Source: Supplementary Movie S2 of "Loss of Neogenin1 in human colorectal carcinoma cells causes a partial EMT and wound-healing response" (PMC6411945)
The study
The authors use siRNA to knock down Neo1 in Caco-2 cells, a human colorectal cancer line that grows as epithelial islands. NEO1 is a receptor that earlier work placed at adherens junctions. They examine junctions, cytoskeleton, gene expression and cell behaviour.

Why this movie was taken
It is the Neo1 siRNA half of a live-imaging comparison of islands; a separate movie shows control siRNA. Single panel, greyscale, apparently transmitted light with no fluorescent marker (the imaging mode is not stated). One image every 15 s for 30 min, 121 frames; the printed clock runs from 00:00 to 30:00 (minutes:seconds). No scale bar is visible and no pixel size is given. The frames carry no treatment label; the identification rests on the caption and file order. The paper does not identify the individual round, dark or bright structures seen in the frames.

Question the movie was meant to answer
Over 30 min, how do cells within the island and at its edge behave, and do they change position or shape?

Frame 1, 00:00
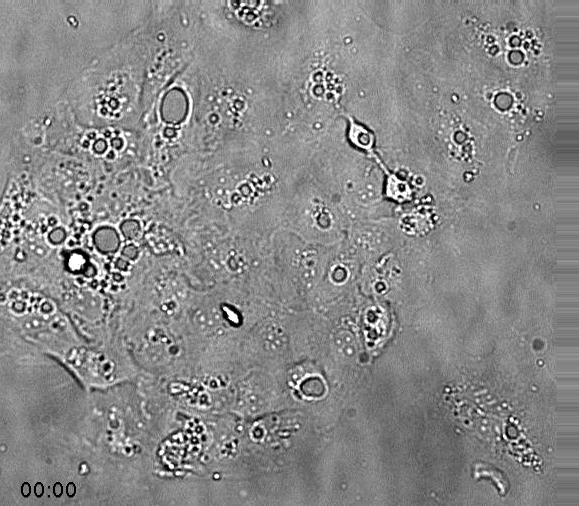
The system is an epithelial island of Caco-2 cells treated with Neo1 siRNA. In epithelia like this, E-cadherin and catenins at adherens junctions couple neighbours' actin, so cells share tension and hold their places, while edge cells grip the substrate and can extend lamellipodia. NEO1, a netrin and RGM receptor, has been placed at those junctions and linked to local actin assembly, so the movie asks whether cells depleted of it keep their positions and shapes.

At the start, most cells are well spread and so thin that their borders barely show; clusters of vesicles and droplets, probably around the nuclei, give away where each cell lies. Some carry large, smooth-walled vacuole-like bodies, which could be fluid vacuoles, enclosed lumens or lipid; this image cannot tell. At one free edge, a cell bows inward in a smooth arc ending at a pointed corner, as expected of a margin under tension between adhesions. Toward the opposite side cells look sparser, and two compact, refractile cell bodies are joined by a thin strand, perhaps retracting cells or incompletely separated daughters. A few very refractile bodies may be dying cells or debris. Motion cannot be judged yet, and nothing here can be attributed to NEO1 loss without the control.

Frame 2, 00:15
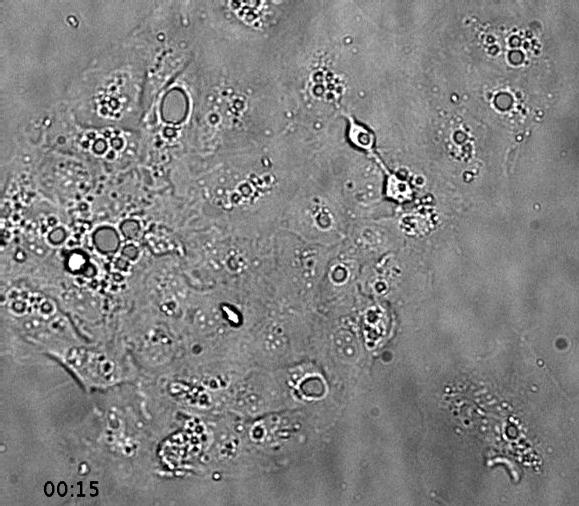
The island is mechanically quiet over these 15 s. Neighbouring cells keep their spacing, the large vacuole-like bodies keep their size and shape, and the free edge keeps its inward arc and pointed corner. The two compact cells are still joined by their thin strand, with no clear shortening. Junctional remodelling and lamellipodial advance usually take minutes, so this stillness does not yet show whether Neo1-depleted cells hold their places. Small differences among the granules could be organelle jostling, but one interval cannot separate that from focus flicker.

The clearest mover is the crescent-shaped body beside the elongated granular cell. It shifts toward that cell without changing form while the cell stays put, so it is probably loose debris or a detached fragment carried by the medium. The dark, blurred round spots, including one beside the granular edge cell, shift together with the printed clock, so they are probably marks in the optics and not vesicles leaving cells.

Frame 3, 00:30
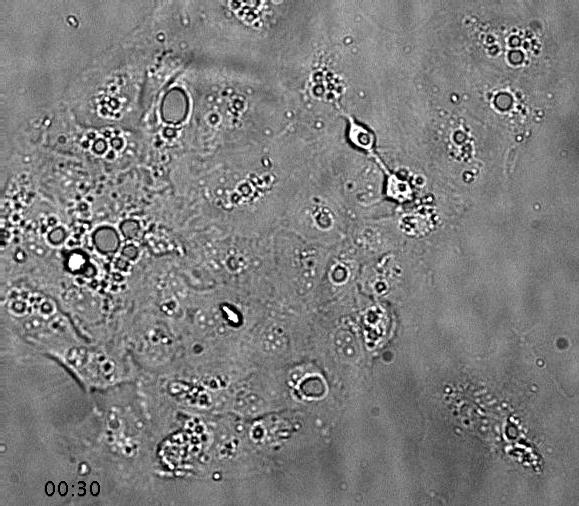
The island still holds its arrangement: the vacuole-rich cells keep their spacing, the large smooth-walled bodies keep their outlines, and neighbouring droplets stay in the same clusters. Nothing here suggests cells slipping past one another or a junction opening, although most borders are too faint to follow directly. The free edge keeps its inward arc and pointed corner, so its adhesions and tension are probably balanced for now, and the compact pair stays joined by a strand of unchanged length. Half a minute is still short for junction remodelling, so this says little about Neo1 depletion.

The drifting crescent has reached the elongated granular cell and can no longer be seen apart from it; that end of the cell now looks more refractile. Overlap fits loose material passing over or settling on the cell better than a sudden change in the cell itself, whose remaining granules stay put. Attachment or uptake cannot be judged yet; if it drifts free again, passing overlap is favoured.

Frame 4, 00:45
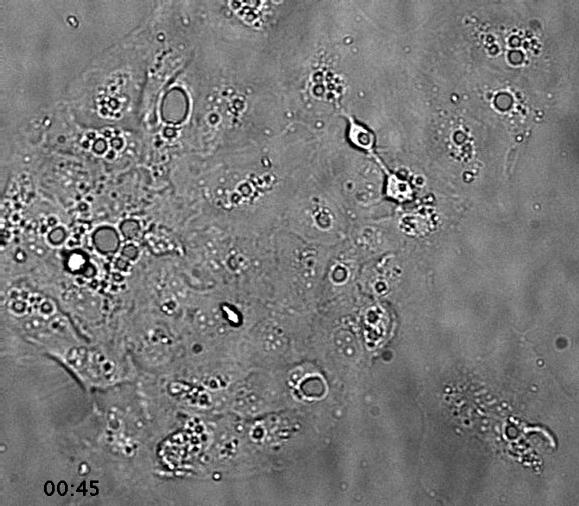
The clearest activity is again beside the elongated granular cell, while the island itself stays still. The crescent comes clear of the cell once more, but now on the opposite flank from the one it approached, with its form and bowed orientation unchanged. It has therefore passed across the cell in about 30 s, and the extra refractility at 00:30 was overlap. Loose material carried by the medium explains this best. A bleb or ruffle would have to vanish from one side of the cell and appear as a copy on the other, whereas such protrusions normally grow from and fold back into the same stretch of membrane. The cell's own vesicle and droplets do not move as it passes, so nothing suggests uptake or pulling.

Within the island, the large vacuole-like bodies and droplet clusters keep their shapes and spacing, the free edge keeps its arc, and the strand still joins the compact pair. There is no visible neighbour exchange or edge advance, so positions are holding so far.

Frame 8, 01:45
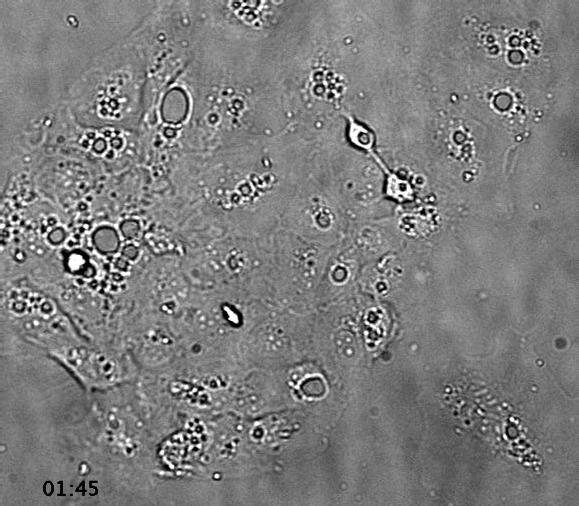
The crescent now leaves the elongated granular cell altogether, as expected of loose material. By 01:00 it lies clear of the cell as a straighter rod, by 01:15 it is farther out at the limit of the view, and by 01:30 it is gone. A cell protrusion would have stayed anchored or been drawn back in. The body is probably a curved fragment or flake tumbling in the medium, its apparent straightening caused by rotation or bending. The cell it passed keeps its outline and droplets, with no sign of tearing or uptake.

The island itself stays put over this minute. The large vacuole-like bodies keep their size and contacts, the free edge keeps its arc and corner, and the strand between the compact pair neither shortens nor breaks. Adhesion and tension therefore still appear balanced, although slower remodelling could yet emerge.

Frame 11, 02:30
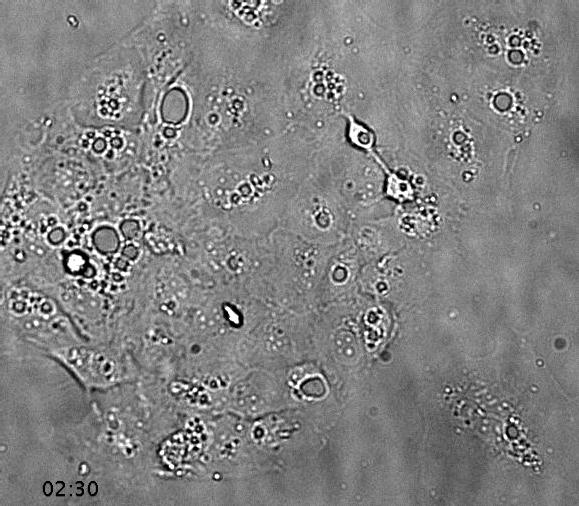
The island keeps its arrangement for another 45 s, with only the first traces of movement at its margins. The vacuole-rich cells hold their neighbours at the same spacing, and their large smooth-walled bodies do not swell, shrink or fuse. On the sparse side, the small body at the outer side of the lower compact cell, the droplets of the cell beside it and the large vesicles nearer the opposite end of that margin all creep outward very slightly. A shared direction over several edge cells fits the start of slow spreading better than random organelle jostling. The strand between the compact pair shows no sign of shortening or breaking.

The concave margin stays in place at its pointed corner, but the far end of its dark ridge thins a little, which could be the first loosening of an attachment or a change in focus.

The elongated cell keeps its shape after the fragment's departure. After 2.5 min, adhesion appears sufficient to hold cells with their neighbours, and most borders are still too faint to judge directly.

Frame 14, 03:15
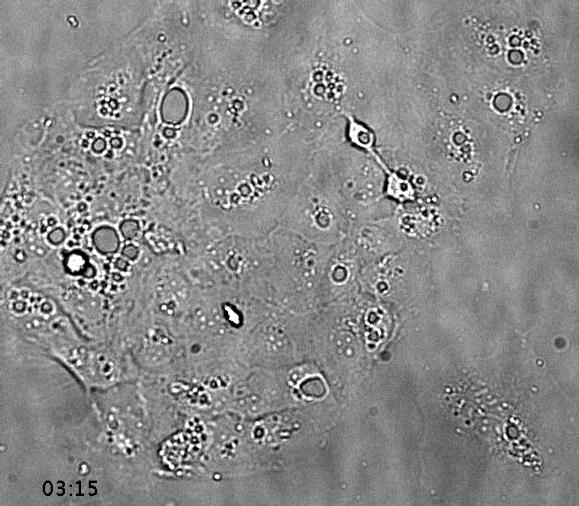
The island keeps its neighbours, but its two free margins have begun to change shape very slowly. Since the start, the far end of the ridge along the concave margin has drawn in, leaving the ridge slightly shorter while its corner holds. On the sparse side, the small body beside the lower compact cell and the rim and vesicles of the flat edge cells have moved outward by a small fraction of a vesicle width, while interior vacuoles stay nearly still. Edge cells rearranging their adhesions and thin cytoplasm would do this before any cell leaves its place.

Several faint borders are also easier to see by 03:15. Small granules brighten across distant cells at the same time, so a slight focus shift explains this better than junctions thickening.

This view helps with the anatomy. One border runs inward from the pointed corner, so that corner is probably where a cell-cell contact meets the free margin, a place where junctional and edge tension could balance. The pale oval holding a few bright spots beside the flat cell with the vesicle column is probably a nucleus with nucleoli. The strand between the compact pair persists, and no gap has opened along the borders that can be seen.

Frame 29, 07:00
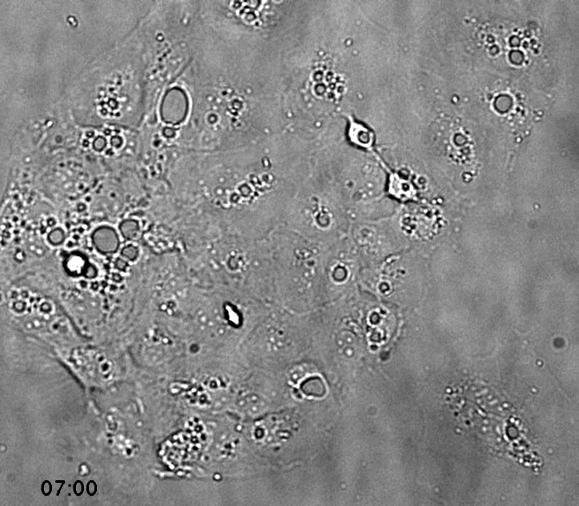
The island stays cohesive through 07:00 while both of its free margins reshape. On the sparser side, a continuous run of edge cells creeps outward together: the lower compact cell, the droplet-filled cell beside it, the cell with a single large vesicle, and the flat cell holding a short column of large vesicles. In that flat cell the curved outer rim advances steadily from 03:15 by more than a third of a vesicle width, and its vesicles follow about half as far, so the thin cytoplasm between them widens. This fits slow spreading, probably driven by actin, with organelles following. Neighbours moving in concert also suggests that their contacts transmit the pull. Focus would not shift vesicles and rim progressively in one direction.

The small body at the outer side of the lower compact cell moves farthest, and a thin beaded process begins to show between it and the cell. The strand to the upper partner neither breaks nor shortens.

At the opposite margin the ridge is now about a quarter shorter than at the start because its far end has drawn in, and the inward arc has flattened to a nearly straight edge. That is probably release or sliding of an adhesion under tension. The vacuole-rich interior cells hold, with no gaps or neighbour exchange.

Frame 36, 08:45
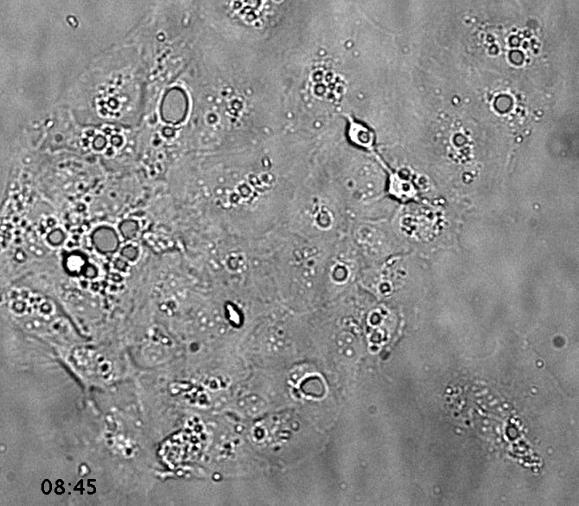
The sparse margin keeps spreading over this 1 min 45 s while the interior keeps its arrangement. In the flat cell with the vesicle column, the rim lies a little farther out than at 07:00 and the large vesicles move the same way, as does the single vesicle of the next cell. The earlier rim shift is therefore part of a continuing advance. The droplets of the cell beside the compact pair drift outward too, and the small body beyond the lower compact cell draws farther away, so the thin process between them lengthens. Slow actin-driven spreading across several neighbouring cells, or traction passed along their contacts, fits this better than organelle transport inside one cell.

At the opposite margin the edge is straight, anchored at its lower corner, and its ridge shortens only slightly more.

The vacuole-rich cells keep their contacts, their large bodies neither fuse nor change size, and the strand between the compact pair persists. No border visibly opens, and no neighbours exchange places, so cohesion survives this outward movement.

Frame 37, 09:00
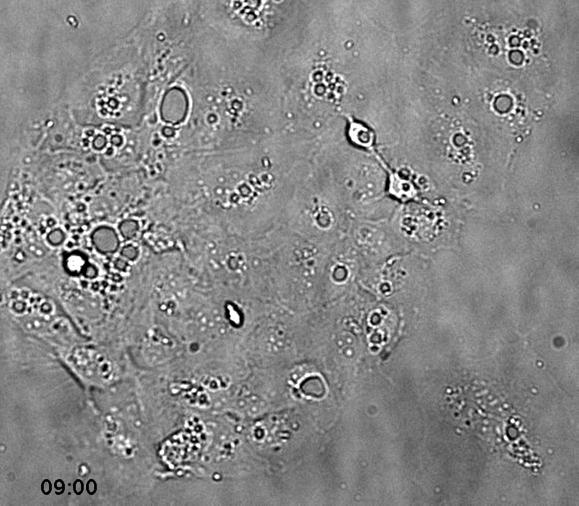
The island does not visibly change over these 15 s. That says little about balance, because the outward creep of the sparse margin is slow enough that one interval carries it only a few hundredths of a vesicle width. The vacuole-rich cells keep their large bodies at the same size and contacts, the compact pair stays joined by its strand, and the edge cell with the dark ridge keeps its straight border and lower corner. In the flat cell near the sparse margin, the vesicle column and rim stay within the small change expected if spreading is simply continuing. Small droplets below the large vacuoles differ only in contrast, within the range of focus flicker.

The ridge-bearing edge cell offers one anatomical clue: faint, fine lines fan outward from its border in both frames. They could be retraction fibres left on the substrate, which would suit the drawing-in of the ridge's far end, or ribs in a very thin lamella, in which case the dark line would be a thick ridge and not the true cell limit. They do not lengthen or shorten here, so this interval cannot decide between these readings.

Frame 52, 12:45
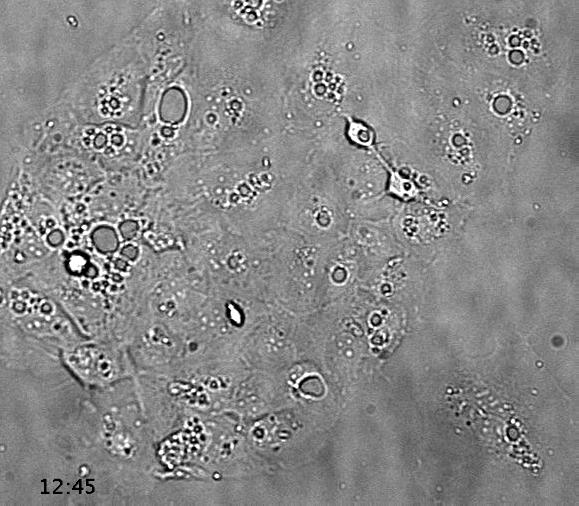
The island's margins go on remodelling while its cells stay together. At the ridge-bearing margin, the far end of the ridge bends inward to make a new blunt corner between about 10:45 and 12:45, and the cell's border toward its inner neighbours becomes more distinct. An outline that began concave and then straightened is now turning convex, while the dark droplets hardly move. This probably reflects cortical actomyosin rounding up the cell as its outer adhesion gives way, and the fine lines still fanning from the border look increasingly like retraction fibres. The ridge has shortened gradually by about a third since the start, which focus cannot explain.

On the sparse side, the flat cell's rim and vesicles move farther out, continuing its spreading. The process of the lower compact cell is now plain as a thin beaded thread ending in the small outer body, and the droplets of the neighbouring cell move outward beside it. Either the process extends by itself or the spreading neighbour draws it out.

Near the large vacuoles, the very refractile body drifts a little and small droplets rearrange, fitting cytoplasmic movement. The large bodies and the pair's strand persist, with no visible gap or neighbour exchange.

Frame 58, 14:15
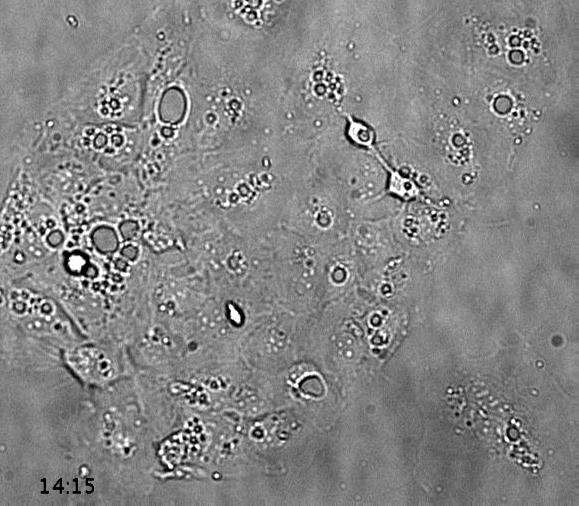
The island's remodelling slows but does not stop. The ridge-bearing edge cell keeps its compact, convex outline, and its ridge bends slightly farther inward at the far end. Its shape change is therefore being held and slightly extended, as expected if cortical tension has settled against fewer outer adhesions. On the sparse side, the flat cell's rim advances only a little, its vesicles barely move, and the process of the lower compact cell lengthens slightly as the small body at its tip moves outward. Spreading there is now slower than in the first nine minutes.

Inside cells, the droplet rosette beside the large oval vacuole is arranged slightly differently, fitting cytoplasmic jostling, although focus could contribute. The line running down from the compact edge cell fades without the cells on either side moving apart, so this is better read as lost contrast than as a junction opening. The vacuole-rich cells keep their places and the pair stays linked, with no neighbour exchange. Cohesion therefore persists at 14:15; whether this is typical without Neo1 depletion needs the control.

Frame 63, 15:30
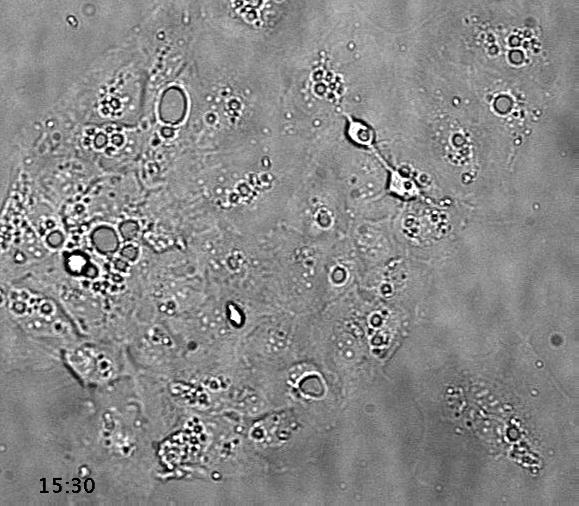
The island is close to stationary over this interval, with only minor adjustments. The edge cell with the shortened ridge keeps its compact outline, so its earlier change has now held for several minutes. That favours a lasting rebalancing of tension and adhesion over a brief contraction that relaxes.

On the sparse side, the flat cell's outer rim does not advance further and its vesicles move only very slightly, so its spreading pauses. The process of the lower compact cell lengthens a little more, and the droplets of the neighbouring cell follow outward, so that part of the margin is still active. A cell beside the large granular cell, near the lower margin, shows a more distinct upper border, but its vesicles stay put, so focus could explain this as well as a slight thickening of the cell edge.

The large vacuole-like bodies keep their contacts, the compact pair stays linked, and no gap or neighbour exchange is visible. Halfway through the recording, the interior cells of this Neo1-depleted island have largely held position, while edge cells on the sparse side have moved outward by up to roughly a vesicle width and kept their neighbours.

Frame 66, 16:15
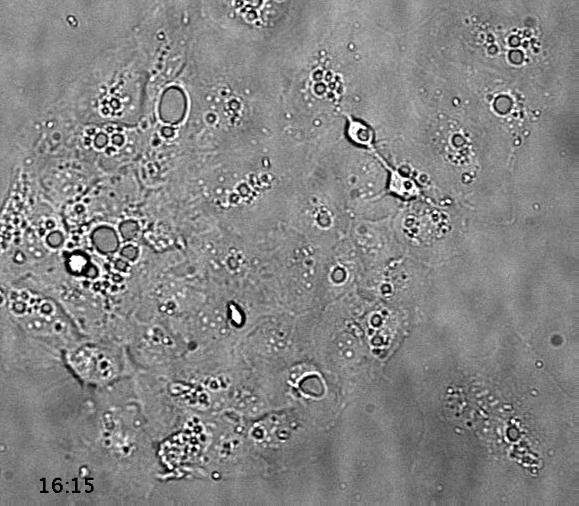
The island shows no clear mechanical change over these 45 s, and cohesion persists. The vacuole-rich cells keep their neighbours, their large bodies neither fuse nor change size, and the strand still links the compact pair. The flat cell near the sparse margin holds its rim and vesicle column, and the process of the lower compact cell is nearly the same length, so outward spreading is paused or too slow to register here.

The edge cell with the shortened ridge looks slightly more compact from 16:00, with a thinner ridge and a more complete outline, while its droplets stay in place. Nearby borders and faint lamella rims, including one around the cell with the large ring-like body, change contrast at the same step, so a small focus shift explains much of this particular difference. It does not undo the earlier compaction, which developed gradually over many frames as the ridge drew in and bent, and the new corner stays where it was.

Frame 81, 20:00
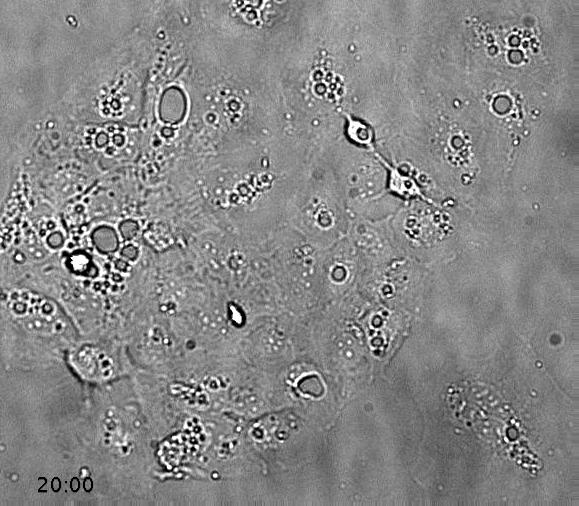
The island keeps its cell arrangement while slow remodelling resumes at both margins and shows itself inside. The ridge-bearing edge cell rounds further: its ridge lies slightly farther inward, its outline is tighter and more convex, and its dark droplets form a neater line along the inner side. Continued compaction, perhaps through cortical actomyosin, explains this better than focus, which would not realign droplets.

On the sparse side, the process of the lower compact cell is clearly longer, and the body at its tip has moved outward again. The droplet-filled neighbour shifts the same way, and the flat cell's rim advances after its pause. Local pulling or spreading could explain this. The strand to the upper partner persists and is slightly longer than at the start, because the two bodies have moved a little apart.

Among the vacuole-rich cells, a dark line sharpens and lengthens between droplet groups just above the large vacuoles. It persists from about 16:15 onward, so it is probably a cell border or cortical fold becoming steeper and not a focus flicker. The isolated elongated cell's clearer outline may be focus. The large vacuole-like bodies neither fuse nor change size, and no gap or neighbour exchange is visible.

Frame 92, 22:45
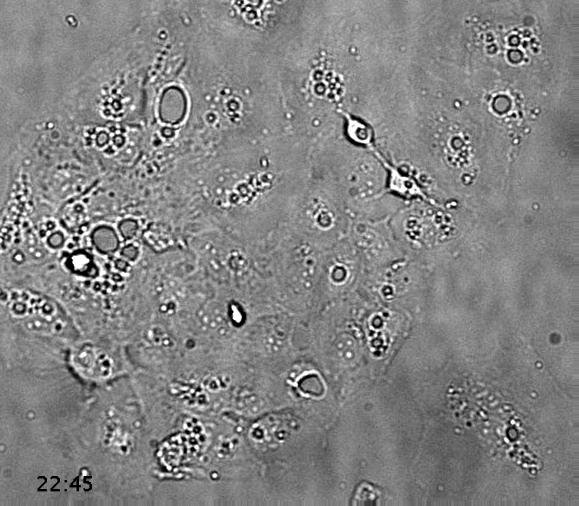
The island holds its arrangement while its sparse margin goes on creeping outward. The process of the lower compact cell lengthens again as the body at its tip moves away, the droplets of the neighbouring cell drift the same way, and the flat cell's rim lies slightly farther from its vesicles. The process stretches without its cell letting go of the strand to its partner, so neither attachment fails. The ridge-bearing edge cell becomes slightly more evenly rounded and keeps its inner line of droplets, consistent with cortical tension now dominating over outer adhesion there.

The large vacuole-like bodies keep their contacts and size. The dark line above them grows longer and more distinct, supporting a real change at an interior border or fold. Elsewhere, outlines in the flat central cells look crisper while the isolated elongated cell's outline softens; such mixed contrast changes fit focus.

A small, refractile-edged body appears below the island at 22:00, having been absent at 21:45. Arrival this fast suggests a detached cell or fragment carried by the medium rather than a crawling epithelial cell. It moves only a little by 22:45 and is still cut off by the edge of the view, so settling cannot be judged.

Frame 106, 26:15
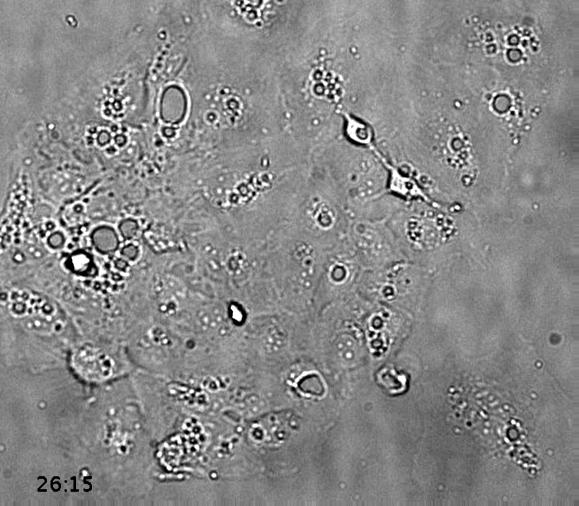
The island stays anchored while a loose body reaches its margin. The refractile-edged body crosses the cell-free gap at a steady pace of about a third of its own width every 15 s from 23:15, keeping the same orientation. From about 25:15 it stops making steady progress and shifts back and forth. It then begins to rotate at 26:00 and lies against the lower tip of the edge cell with the stacked vesicles by 26:15. Such a pace without a leading lamella fits drift or sliding in the medium, because epithelial cells usually crawl far more slowly. A very faint, thin rounded outline travels at its flank and turns with it, perhaps a bleb, so a dying cell is plausible. Rotation beginning near the margin may mean contact, but overlap is not proof. A blurred body over the sparse side also suggests floating material.

The edge cell neither recoils nor reaches out. The process of the lower compact cell continues to lengthen outward and bends slightly with the neighbour's drifting droplets. At the opposite margin the ridge now follows a smoothly rounded border, consistent with continued modest compaction. The strand-linked pair and vacuole-rich cells keep their contacts, with no visible gap opening.

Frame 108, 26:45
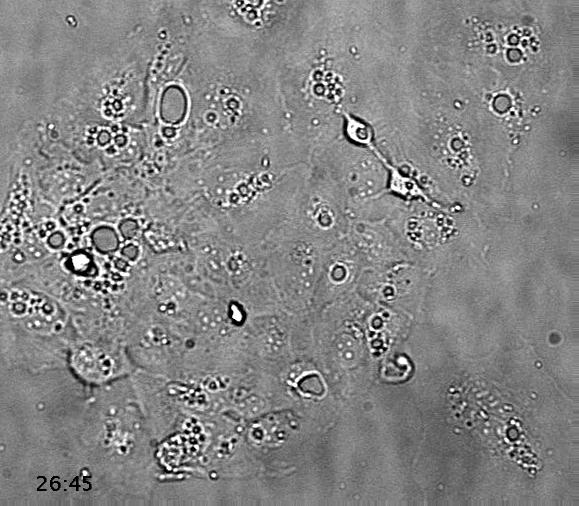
The loose body at the island's margin keeps turning but hardly travels, so it is not firmly spread on or fused with the edge cell. Its bright spot swings progressively from the outer lower side to the top over 30 s, and its outline becomes rounder, while the body slides only slightly up beside the tip of the cell with the stacked vesicles. Pivoting in place would suit a rigid, uneven fragment or rounded cell pushed by weak flow around a loose tether or weak adhesion. The faint rounded outline at its flank is carried round toward the top as well, so if it is a bleb it belongs to this body, which would favour a dying cell over inert debris. Contact is still unproven.

The edge cell's vesicles and rim do not respond. The blurred body over the sparse side has gone by 26:30, supporting its reading as floating material. The strand-linked pair, large vacuole-like bodies and compact ridge-bearing edge cell show no change that 30 s could reveal, so the island's cohesion is undisturbed.

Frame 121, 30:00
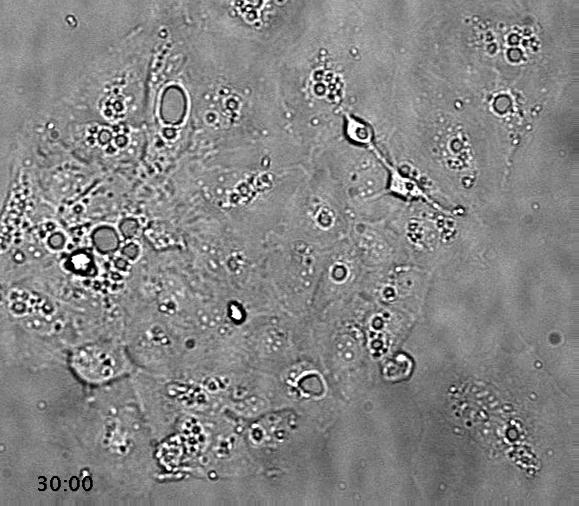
The island ends the recording cohesive, while the loose body that was rolling at 26:45 stays lodged at the tip of the cell with the stacked vesicles. It remains there for more than three minutes with only small shifts, its bright spot still uppermost, even as a blurred floating body passes elsewhere by 27:45. This makes weak adhesion or snagging more likely than simple overlap, though contact remains unproven.

The sparse margin is still creeping outward. The process of the lower compact cell lengthens further, and its tip now lies almost twice as far from the vesicle in its cell body as at 00:00. The neighbour's two droplet groups, already distinct, both drift outward, and the rim of the flat edge cell lies slightly farther from its vesicles, with no recoil near the lodged body. The pair's strand persists.

The large vacuole-like bodies and the compacted ridge-bearing cell hold. Across 30 min, these Neo1-depleted cells keep their neighbours and show no visible gaps, but the margin is not static: one stretch spreads outward while a cell on the opposite side rounds up. Whether NEO1 loss changes this behaviour requires the control.

